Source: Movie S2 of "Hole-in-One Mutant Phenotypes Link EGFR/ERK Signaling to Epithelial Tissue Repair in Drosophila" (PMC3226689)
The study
The authors use a laser to wound the ventral epidermis of living stage 15 Drosophila embryos, film what follows, and compare control embryos with embryos mutant for holn1 (CG5198), which encodes a GYF-domain protein.

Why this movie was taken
It is the mutant half of a control/mutant pair. The embryo carries holn1 c07150, a piggyBac transposon inserted in the coding region and predicted to truncate the GYF domain. It expresses Cherry-moesin, which labels actin, under the epidermal driver e22c-Gal4. There is one greyscale panel; brighter means more Cherry-moesin signal. Spinning disc confocal at 25°C; each frame is a Z projection of 23 slices (23 µm in total), one per minute. The printed clock runs from 0 to 221 min; the 0 min frame was taken just before wounding. Scale bar 20 µm. Any arrows were added by the authors.

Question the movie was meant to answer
How do the epidermis and its actin behave after a laser wound in a holn1 mutant embryo, and over what time course?

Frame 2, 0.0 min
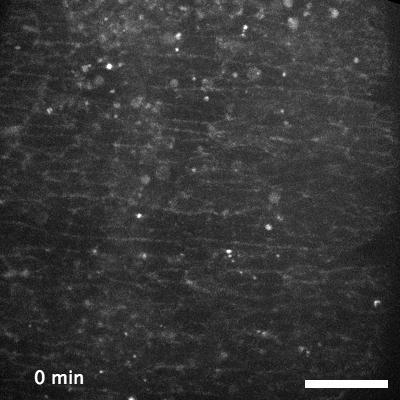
The ventral epidermis of this stage 15 embryo is a single layer of epithelial cells, joined by adherens junctions and lined by cortical actin, that seals the body. In wild-type embryos, a laser wound typically makes the cells at the margin assemble an actomyosin cable, linked from cell to cell through their junctions, which contracts like a purse string. Filopodia and lamellipodia help draw and knit the edges together, and neighbouring cells stretch to cover the gap. Cherry-moesin binds filamentous actin, so it should report both the cable and the protrusions. Here holn1 carries a predicted GYF-domain truncation, and the wound tests whether closure needs the intact gene. Related GYF proteins elsewhere associate with the splicing machinery, so any effect on actin could be indirect.

Just before wounding, the epidermis is continuous, with no gap and no actin ring. Actin is low and spread across the tissue, with faint, roughly parallel lines that are probably the aligned borders of elongated cells. The mutant can therefore build an epithelium that looks intact at this resolution. Scattered bright spots and rounded bodies may be actin-rich aggregates or labelled cell debris, perhaps inside hemocytes beneath the sheet; they predate injury and so are not a wound response.

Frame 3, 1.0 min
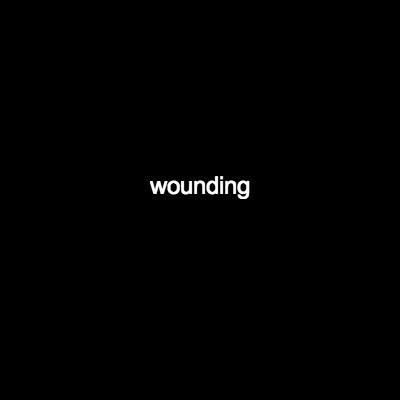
The epidermis is wounded by the laser at this point, but the movie replaces the tissue with a title card, so neither the damage nor the cells' first reaction can be seen. The dark field is not a loss of Cherry-moesin, and the length of the gap cannot be read from the card.

From other work on fly epithelia, the laser destroys a patch of cells, and the surrounding sheet, which is under tension, recoils and widens the hole within seconds. Calcium floods the neighbouring cells, and over the following minutes actin and myosin II gather at the edges facing the wound while E-cadherin is lost from those edges. Whether holn1 mutant cells take these early steps is unknown here. The next tissue frames should show how large the starting hole is and whether its margin has begun to concentrate actin.

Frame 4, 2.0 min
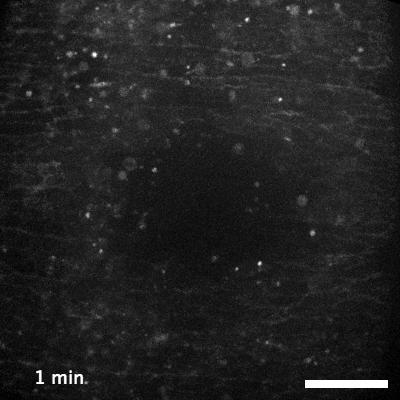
By 1 min on the printed clock, the epidermis has lost a patch of its sheet, but the surviving cells have not yet organised actin around it. Cherry-moesin has nearly disappeared from a roughly oval area about 40 µm across. Its border fades gradually into the surrounding epithelium, with no bright line marking a leading edge. Laser ablation, followed by recoil of the tense sheet, probably opened this gap. The laser can also bleach the reporter in cells that survive, so the dark area may overstate the true hole.

The lack of a cable is not yet a mutant defect, because wild-type fly epidermis also takes several minutes to gather actin and myosin at the wound edge. Farther out, the cells keep their faint, aligned actin lines, so structural damage looks local. Even this distant epidermis is about a third dimmer than before wounding, however, probably from bleaching or changed imaging, so general dimness should not be read as actin loss. The few rounded bodies within and beside the gap are probably cell remnants or hemocytes, which this marker cannot distinguish.

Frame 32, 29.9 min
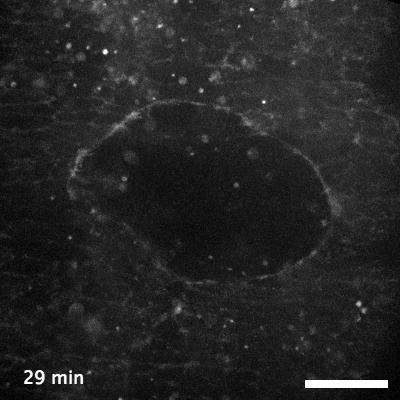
The holn1 mutant epidermis builds an actin cable around its wound, and the gap just begins to shrink. Marginal cells first gather Cherry-moesin in separate stretches by about 10-15 min, which join into a nearly complete ring by 24 min. Segment-by-segment assembly suggests that each cell polarises actin to its wound-facing edge, then links to its neighbours through junctions. The ring remains uneven, weakest along one flank, so tension may be too, though myosin is unlabelled. From 20 to 29 min the opening narrows from roughly 71 × 47 to 64 × 44 µm, consistent with early contraction. This mutation therefore does not block cable assembly; whether it slows it requires the control.

The dark patch at 1 min did not overstate the final wound, as I had suggested: the cable encloses a larger area. Dim material between the early dark core and the first cable segments fades, probably damaged cells being lost, while recoil may also have widened the hole.

In the epidermis just outside the ring, a second, small hole appears at about 11-13 min, perhaps a tear or a lost damaged cell. Its neighbours gather actin around it, round it up to about 7-8 µm, and draw it shut into a bright knot by 27 min. Mutant cells can thus complete a purse-string-like closure at small scale.

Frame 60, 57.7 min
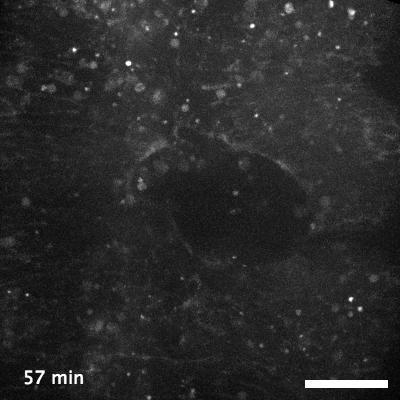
The holn1 mutant epidermis keeps closing its wound even as its actin cable loses continuity. The opening shrinks from about 64 × 44 to 44 × 33 µm, roughly halving its area. Between 34 and 38 min, neighbouring cable segments dim where they meet, and fine actin processes, probably filopodia, project into the gap there (the authors' arrows). From about 39 min a faint, straight process or sheet edge runs roughly 13 µm from one segment's tip to debris in the gap, and it is still traceable at 44 min, so these cells can also protrude. By 44-48 min the segments are offset, with the margin lagging in a notch on one side, and by 57 min only short, faint stretches remain.

A cell-to-cell link may have weakened or cable actin may be turning over, but neither junctions nor myosin is labelled. Bleaching is an unlikely cause, because the nearby epidermis keeps its brightness; focus could add to the fading, but not to the offset.

My suggestion that the weakly marked flank pulls less is not supported by its movement: it advances at least as far as the strongly marked edges. Tension from elsewhere in the ring, cell stretching or crawling could carry it. Whether wild-type cables break up this way needs the control.

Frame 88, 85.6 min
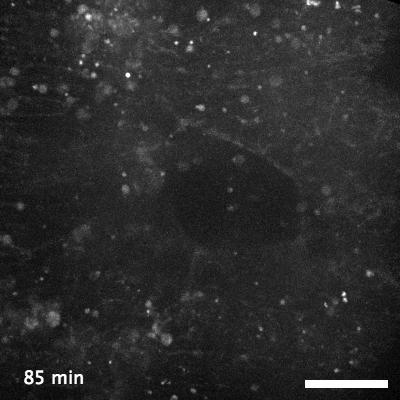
The holn1 mutant epidermis finishes drawing in its lagging flank, then closure nearly stalls. By 62 min faintly labelled tissue fills most of the recess on that side, accounting for most of the narrowing from about 44 × 33 to 32 × 29 µm. The hole then hardly changes through 85 min, so the earlier pace is not sustained. Advancing epidermal cells probably filled the recess, although rounded cells or debris gathered there could exaggerate the gain.

Actin now persists mainly along one margin, faint but straightened by 80-85 min between two corners of the wound. That shape suggests this stretch is still under tension, while little cable remains elsewhere to complete a purse string. Lost contractile continuity could explain the stall, as could resistance from the stretched sheet. Actin too weak for this marker could remain, but the surrounding epidermis has not dimmed, so bleaching is unlikely to be hiding a strong ring. No clear protrusions bridge the gap.

The large granular bodies that appear away from the wound after 71 min are possibly hemocytes, and do not visibly converge on it. Only the control can show whether this pause is a mutant defect.

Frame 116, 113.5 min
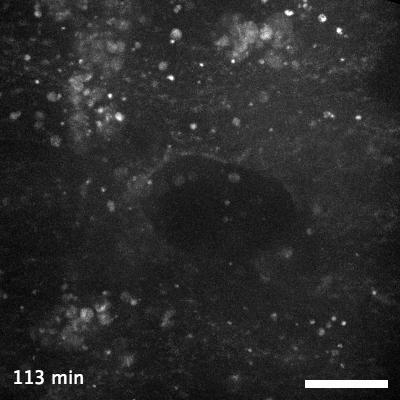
The holn1 mutant epidermis is still not closing its wound; it reshapes the opening more than it shrinks it. The gap goes from about 32 × 29 µm to roughly 38 × 24 µm, lengthening mainly by 94 min and then narrowing more slowly, with little net loss of area. The margin that kept its actin advances a few micrometres relative to debris in the hole, while the end beside it slips outward. Lengthening follows the faint lines of the aligned cells, so tissue tension along that axis probably outpulls the margin there.

Cherry-moesin still marks this margin and, at 94 min and again by 113 min, a fainter stretch around its corner. Patchy actin can thus persist or reassemble, although focus could explain its coming and going. No continuous ring returns, which fits weakened purse-string contraction, with myosin untested.

The granular groups enlarge away from the wound. Some span about 20 µm, too wide for single hemocytes as I had suggested; they may be cell clusters or deeper tissue.

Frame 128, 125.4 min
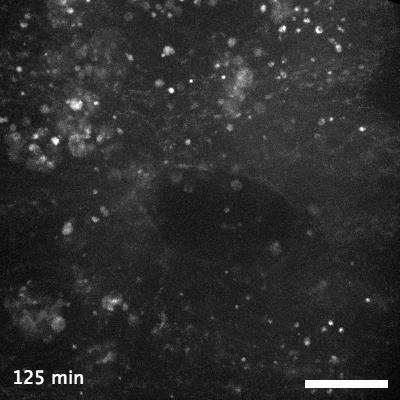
The holn1 mutant epidermis has resumed closing slowly, from about 38 × 24 to roughly 34 × 20 µm, though its poorly marked edges make these sizes approximate. The margin that kept its actin advances about 1.5-2 µm relative to debris in the hole, after allowing for drift of the whole field. Spots in the tissue behind it shift by a similar amount, so the sheet probably moves or stretches as a unit rather than the front row crawling alone.

Cherry-moesin shrinks to a short, straight stretch on that margin, while the part around the corner fades, apart from thin outlines near both ends at about 119 min. This remnant may still pull, but no ring reforms, and relaxing tension in the sheet could also help.

Some distance behind this margin, epidermal cells begin to show short actin dashes in rows, first faintly at about 115-117 min and clearly by 121-125 min. They are probably denticle precursors, so the sheet starts patterning its surface while the wound is still open.

Away from the wound, the granular groups split and rearrange within minutes, and one moves several micrometres toward the hole without reaching it. This favours clusters of motile cells, possibly debris-laden hemocytes, over static deeper tissue, although moving internal organs remain possible.

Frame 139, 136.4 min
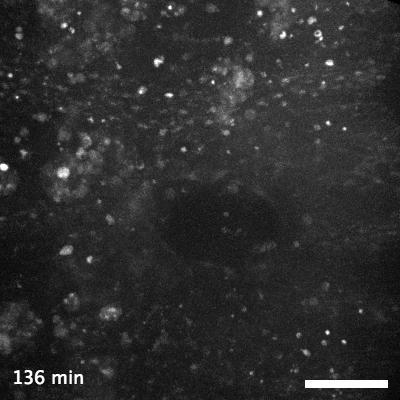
The holn1 mutant epidermis keeps closing slowly, now mainly along the wound's long axis. The gap goes from about 34 × 20 to roughly 29 × 19 µm, with its faint edges limiting precision. At the end opposite the granular groups, spots in the sheet move about 2-3 µm inward, so the tissue probably shifts as a unit. This partly reverses the earlier lengthening, perhaps because tension along the aligned cells has relaxed.

Cherry-moesin's last clear cable stretch fades into diffuse patches, yet its margin still advances about 1.5 µm relative to debris in the hole. A strong, continuous cable is therefore not visibly required for this slow movement; weak actin, crawling or pushing from the surrounding sheet could drive it. Meanwhile the actin dashes behind this margin become more numerous and stand in several rows, so surface patterning advances as the wound cable disappears.

One granular group slides about 12-16 µm past nearby, almost stationary epidermal spots, without entering the wound. Its members rearrange but largely travel together, so moving internal tissue is as plausible as the motile cell clusters I favoured.

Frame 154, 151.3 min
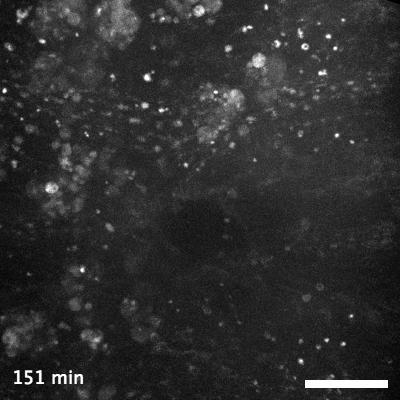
The holn1 mutant epidermis speeds up its closure, roughly halving the wound from about 29 × 19 to 19 × 14 µm, mostly after 141 min. The late stall was therefore not permanent. Most of the gain comes at the end opposite the granular groups beside the wound, where the margin advances about 8-9 µm and reaches debris that had lain mid-hole.

Spots in the tissue behind that end move only about 2 µm inward, so unlike before, sliding of the sheet cannot explain the advance. Leading cells probably spread or flatten into the gap there, although no lamellipodia are resolved and a faint, blurred edge could exaggerate the gain. On the flank facing the upper granular group, epidermal spots and margin both move about 2-3 µm inward, so that tissue still shifts together.

No Cherry-moesin ring returns, so this faster phase also lacks a visible cable, although actin too weak to resolve could remain. The dash rows on the same flank keep brightening, so surface patterning and closure now run side by side. The granular groups rearrange locally but now drift largely with nearby spots, without entering the wound.

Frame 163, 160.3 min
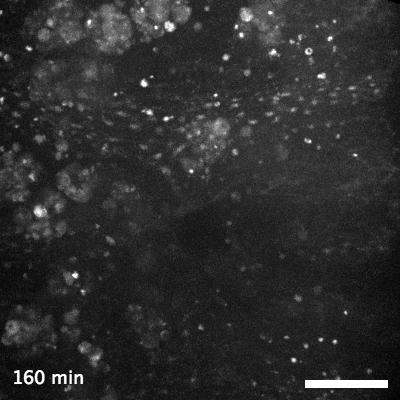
The holn1 mutant epidermis keeps closing its wound, from about 19 × 14 to roughly 12 × 10 µm, a steady shrinkage with no sudden step, although the margins remain blurred. At the end that led the previous advance, the margin moves about 3 µm along the long axis while spots behind it gain almost nothing in that direction, which again suggests spreading cells. Opposite, epidermal spots move about 1-2 µm inward, so sheet movement also contributes. Cherry-moesin shows only a faint line along the upper flank, not a restored ring.

The rows of short actin dashes on that flank persist, and a fainter row becomes traceable at the wound's level, well to one side of it. Rows that have strengthened gradually over some 40 min are better explained by growing denticle precursors than by a change of focus.

Two neighbouring granular groups move roughly 8-11 µm in opposite directions, one toward the wound. This weakens my shared internal-tissue drift explanation. Another rounds into a roughly 10 µm body of vesicles around a dark centre, compatible with a single debris-laden hemocyte. None visibly enters the hole.

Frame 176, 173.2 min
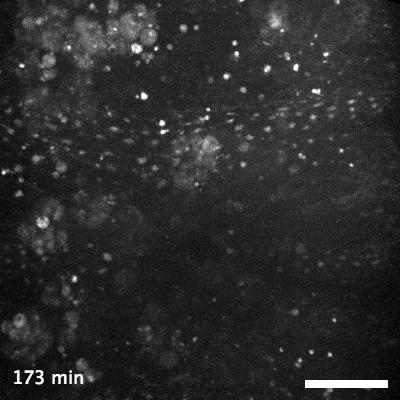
The holn1 mutant epidermis has nearly covered its wound, though the final seal cannot be confirmed. The dark gap stays distinct to 166 min, then flattens and loses contrast, leaving a faint patch under about 10 µm across by 173 min. Low Cherry-moesin at this site could mean thinly spread cells over the gap or a small remaining hole.

On the upper flank, denticle-like dashes move about 1-1.5 µm more than debris in the gap, so sheet movement probably contributes; spots on the opposite flank show no matching approach. The faint actin line on the upper flank fades after 166 min and no ring forms, so this phase also proceeds without a visible cable.

The dashes persist in rows while drifting with the sheet, strengthening the denticle interpretation over a brief focus change.

The rounded vesicle-filled body opens and spreads into diffuse patches by 171 min, weakening my single-hemocyte reading; a loose cluster or a hemocyte changing shape both fit.

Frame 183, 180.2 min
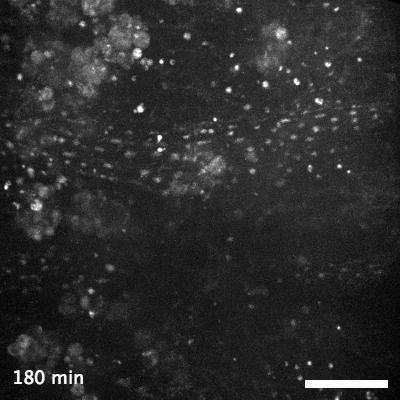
The holn1 mutant epidermis is now patterning its surface more visibly than it is moving to close the wound. The site remains a faint, low-contrast patch without an actin ring, so a thin cover and a small remaining hole still cannot be told apart.

The upper flank moves roughly 1.5 µm toward debris at the site, but spots on the opposite flank move about 1 µm away from it. The two flanks therefore approach by under 1 µm, so most of this motion is whole-sheet drift, and debris is an imperfect reference for my earlier estimates of sheet closure.

Denticle-like actin dashes now form clearer parallel rows on the upper flank, and fainter rows lie on either side of the wound's level. These are probably neighbouring segmental belts, suggesting that development continues despite the slow repair.

One granular group beside the wound drifts with the sheet until 176 min, then reverses and travels about 8 µm in four minutes, a speed plausible for hemocytes, though internal organ movement remains possible.

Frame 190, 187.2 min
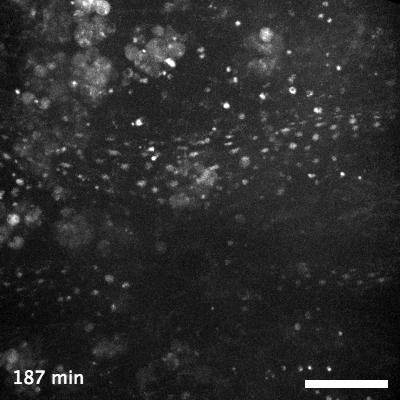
The holn1 mutant epidermis continues its slow shift and surface patterning, while the fate of the wound stays unresolved: its site is still a dim, poorly bounded patch with no actin ring. Spots on the upper flank move about 2-3 µm toward the site, whereas those at its level and most on the opposite flank move about 1-1.5 µm the same way. The flanks therefore approach by only about 1 µm on top of whole-sheet drift, consistent with slight contraction or relaxation of the tissue above, but close to the limit of measurement.

Denticle-like dashes keep their rows as the sheet moves and become easier to see in the lower belt, which supports continuing denticle formation.

The granular groups slide independently of the epidermis. One opens into a rosette about 14 µm across and travels 7-8 µm along the sheet, while two others move 6-7 µm the opposite way. Opposed motion fits vesicle-laden hemocytes better than a single drifting organ, though body-wall or gut movements could also displace them.

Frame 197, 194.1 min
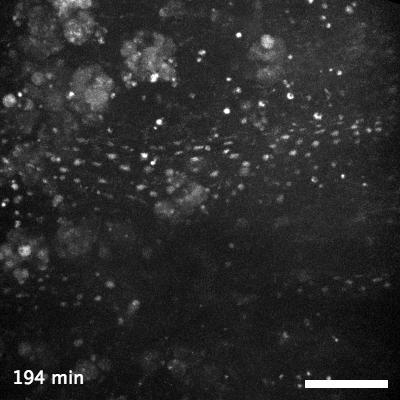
The holn1 mutant epidermis has stopped measurably narrowing its wound. Marks on the two flanks move about 1-1.5 µm in the same direction, so they drift with the sheet rather than approach each other. The under-1-µm and 1-µm approaches I gave for the last two intervals are therefore better treated as near measurement noise. The site keeps its dim, diffuse Cherry-moesin signal without a ring or protrusions, so a thin new epithelial cover and a small residual hole both remain possible.

The upper belt shows more actin dashes in the part near the granular groups, arranged in clearer parallel rows. Epidermal cells there are probably still building denticles, although thinning of the overlying granular haze also exposes them.

The granular bodies mostly slide the same way as the sheet, but farther: one rosette travels about 8 µm and the group nearest the wound about 5-6 µm. This shared direction revives body-wall or gut movement as an explanation. However, their unequal speeds, and one rounded body moving 4 µm sideways, still allow hemocyte migration.

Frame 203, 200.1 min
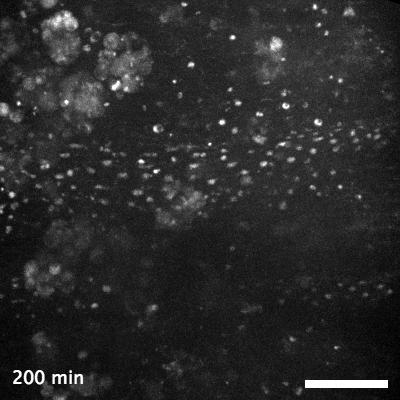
The holn1 mutant epidermis still shows no measurable wound closure. Marks on both flanks move about 1.5-2 µm in the same direction, so the sheet drifts as a whole. The small spots at the wound site move only about half as far, probably because they are debris on another layer, which again makes them a poor reference for closure. The site stays dim, without an actin ring or protrusions, so a thin cover and a residual hole remain indistinguishable.

Denticle-like actin dashes keep their rows in both belts through this drift, consistent with patterning that outlasts active repair.

The granular groups move in opposite directions on different schedules. The lower group beside the wound travels about 8 µm toward the wound's level, mostly before 197 min, while one upper rosette moves about 6 µm the other way, faster afterward. This weakens the shared-drift explanation I revived last time and favours independent hemocytes, although folding gut or hemolymph flow could also shear them. None reaches the wound.

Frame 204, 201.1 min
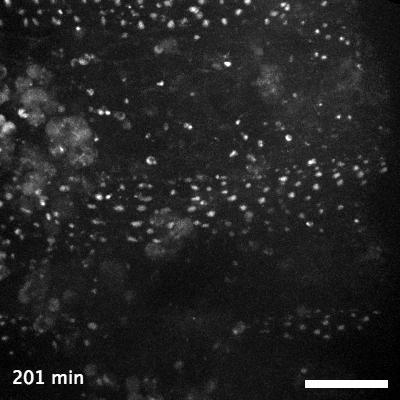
The holn1 mutant epidermis abruptly slides about 8 µm past its surroundings in one minute, far faster than its earlier drift, and this is not wound closure. Dashes in the belt beside the wound, spots above it and the belt at the wound's level all shift by about 7.5-8.5 µm, the last also about 3 µm sideways. The field dims and the dashes sharpen in the same step, so a refocus or stage adjustment probably contributes. It cannot be the whole cause, because the two belts shift unequally and small spots at the wound site and one granular patch appear to move only about 2-4 µm; real body movement is therefore likely too. Early muscle contraction is plausible about three hours after stage 15, though muscle is unlabelled.

The slide brings a third belt of short actin dashes into view, separated from the wound-side belt by sparsely marked epidermis. This repeated spacing strengthens the interpretation of segmental denticle belts.

The large granular groups regroup too much to match individually, so this jump cannot distinguish hemocyte migration from displacement by body movement. The wound site remains dim, without a ring, and its seal is still uncertain.

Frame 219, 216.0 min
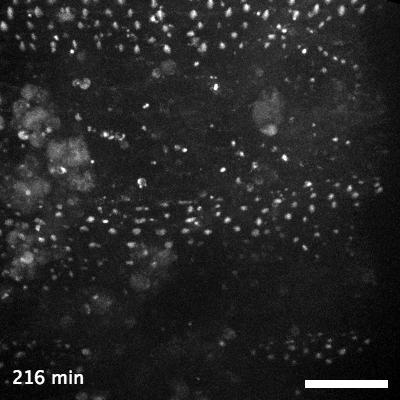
The holn1 mutant epidermis shows no further measurable closure; it drifts steadily as a whole. Marks in the belts on either side of the wound both shift about 5 µm the same way, leaving the distance between them almost unchanged, while a faint spot at the wound's level moves under 2 µm and is probably on another layer. The site stays dim without an actin ring, so its seal is still unproven.

The sheet does not spring back from the 201 min jump, so a brief muscle twitch, which I had called plausible, is now less likely than lasting body movement or a stage shift.

Epidermal cells keep their actin dashes in rows. Those in the upper belt look larger and some are elongated across the belt, consistent with growing denticles, though better focus could contribute.

Two large granular groups beside the belts keep their shape and travel about 5 µm with the sheet, which weakens independent migration for them. The group nearest the wound moves 7-8 µm obliquely, so some sliding persists.

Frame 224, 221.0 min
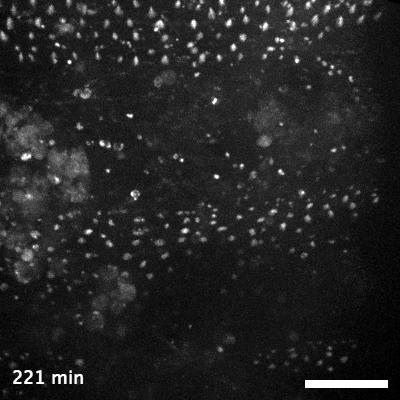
The holn1 mutant epidermis ends the film still without measurable closure. Marks in the belts on both flanks shift about 2-3 µm the same way, and the difference between them is too small to separate from noise. No actin ring or protrusion returns at the dim wound site, so the final seal is still unproven. Over the whole film, the cells built a cable by about 24 min, lost its continuity by 57 min and nearly covered the gap by about 173 min. In the paired control, a ring forms at about the same time, stays strong as the gap shrinks and the gap is far smaller by 47 min, so poor maintenance of the cable and slow closure are plausible mutant effects, though this is one pair and the mutant's wound looks larger.

Denticle-like dashes keep their rows in all three belts, and those in the uppermost belt are mostly wedge-shaped, which fits developing denticles.

The granular group nearest the wound travels about 10-11 µm obliquely, past the wound's level rather than into it, while the two groups farther to the side largely follow the sheet. Hemocyte clusters could move at this speed, but internal organs or hemolymph flow remain possible.

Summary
The ventral epidermis is a tense cell sheet that repairs itself by gathering actin at the wound edge, pulling, and moving or spreading neighbouring cells inward. In this holn1 mutant, the laser cleared a patch by 1 min. Marginal cells gathered Cherry-moesin in segments by 10-15 min and joined them into a nearly complete, uneven ring by 24 min. A small second hole nearby gained its own actin rim and closed by 27 min. The main wound narrowed from about 71 × 47 µm at 20 min to 44 × 33 µm at 57 min, while the ring dimmed and broke from 34-38 min onward. Closure nearly stalled between 62 and 113 min, when the hole mostly changed shape. It then resumed slowly and sped up after 141 min without a visible cable, probably through sheet movement and cell spreading. Only a faint patch under about 10 µm remained by 173 min, with no measurable closure afterward. Meanwhile, epidermal cells formed rows of actin dashes, probably denticles, from about 115-125 min, while the wound was still open.

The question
The movie answers partly. This holn1 mutant epidermis assembles an actin cable (10-29 min) but does not keep it: segments separate from 34-38 min, leaving short stretches by 57 min and one margin by 85 min. Closure is slow and uneven, with a distinct hole at 151 min and near-coverage at 173 min; the 221 min frame does not prove a final seal. In the paired control, the ring is nearly complete by about 18 min, so assembly in the mutant is similar or only slightly late. The control ring then stays strong while the gap loses about 80% of its area by 47 min, against about half in the mutant over the same period, and its authors give closure at 110 min. The control cable also shrinks to an arc by about 57-72 min, but on a nearly closed wound. Failure to keep the cable is therefore the likeliest defect. Cable loss coincides with slowing, but later closure without a visible cable prevents a simple causal claim. Bleaching is an unlikely reason for the loss, because the surrounding epidermis stays bright. This is one embryo of each kind, and the mutant's wound looks larger, which alone would lengthen closure: in fly embryos it takes from about 30 min to several hours depending on wound size [PMC4876545]. Replicates with matched wounds and a rescue are needed to attribute the defect to holn1.

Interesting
1. Late closure speeds up without a visible cable (141-160 min). Cells may spread into the gap as sheet tension relaxes. I am moderately sure of the acceleration, less of the mechanism. Labelling membranes and myosin, and cutting the margin or flanking tissue by laser, would test it.

2. A small hole of about 7-8 µm just outside the wound closes within its own actin rim (11-27 min), while the large ring later breaks. Mutant cables may fail only when they are long, heavily loaded or needed for longer. I am sure of the closure, unsure of the cause. Wounds of graded size in control and mutant embryos, with myosin labelled, would test this.

3. The lower denticle-like belt has few dashes around the wound's level (194 and 221 min), while dashes persist to either side. The wound may have removed denticle-forming cells, or the covering cells may not make denticles. Confidence is low, because curvature and focus could hide dashes, and the control's wound lies between belts. Unwounded mutants and later cuticle preparations would test this.

4. Granular bodies enlarge and rearrange beside the wound after 71 min, yet none visibly enters it. In the control, similar bodies form a column that is probably the ventral midline, and some lie within the gap from 1 min. Fly macrophages migrate along the ventral midline and hold engulfed mCherry-labelled corpses by stage 15 [PMC7262594], so debris-laden hemocytes are now the better reading. The mutant's wound may simply lie off the midline, so their absence does not show failed recruitment. A hemocyte-specific reporter with depth-resolved imaging would settle this.

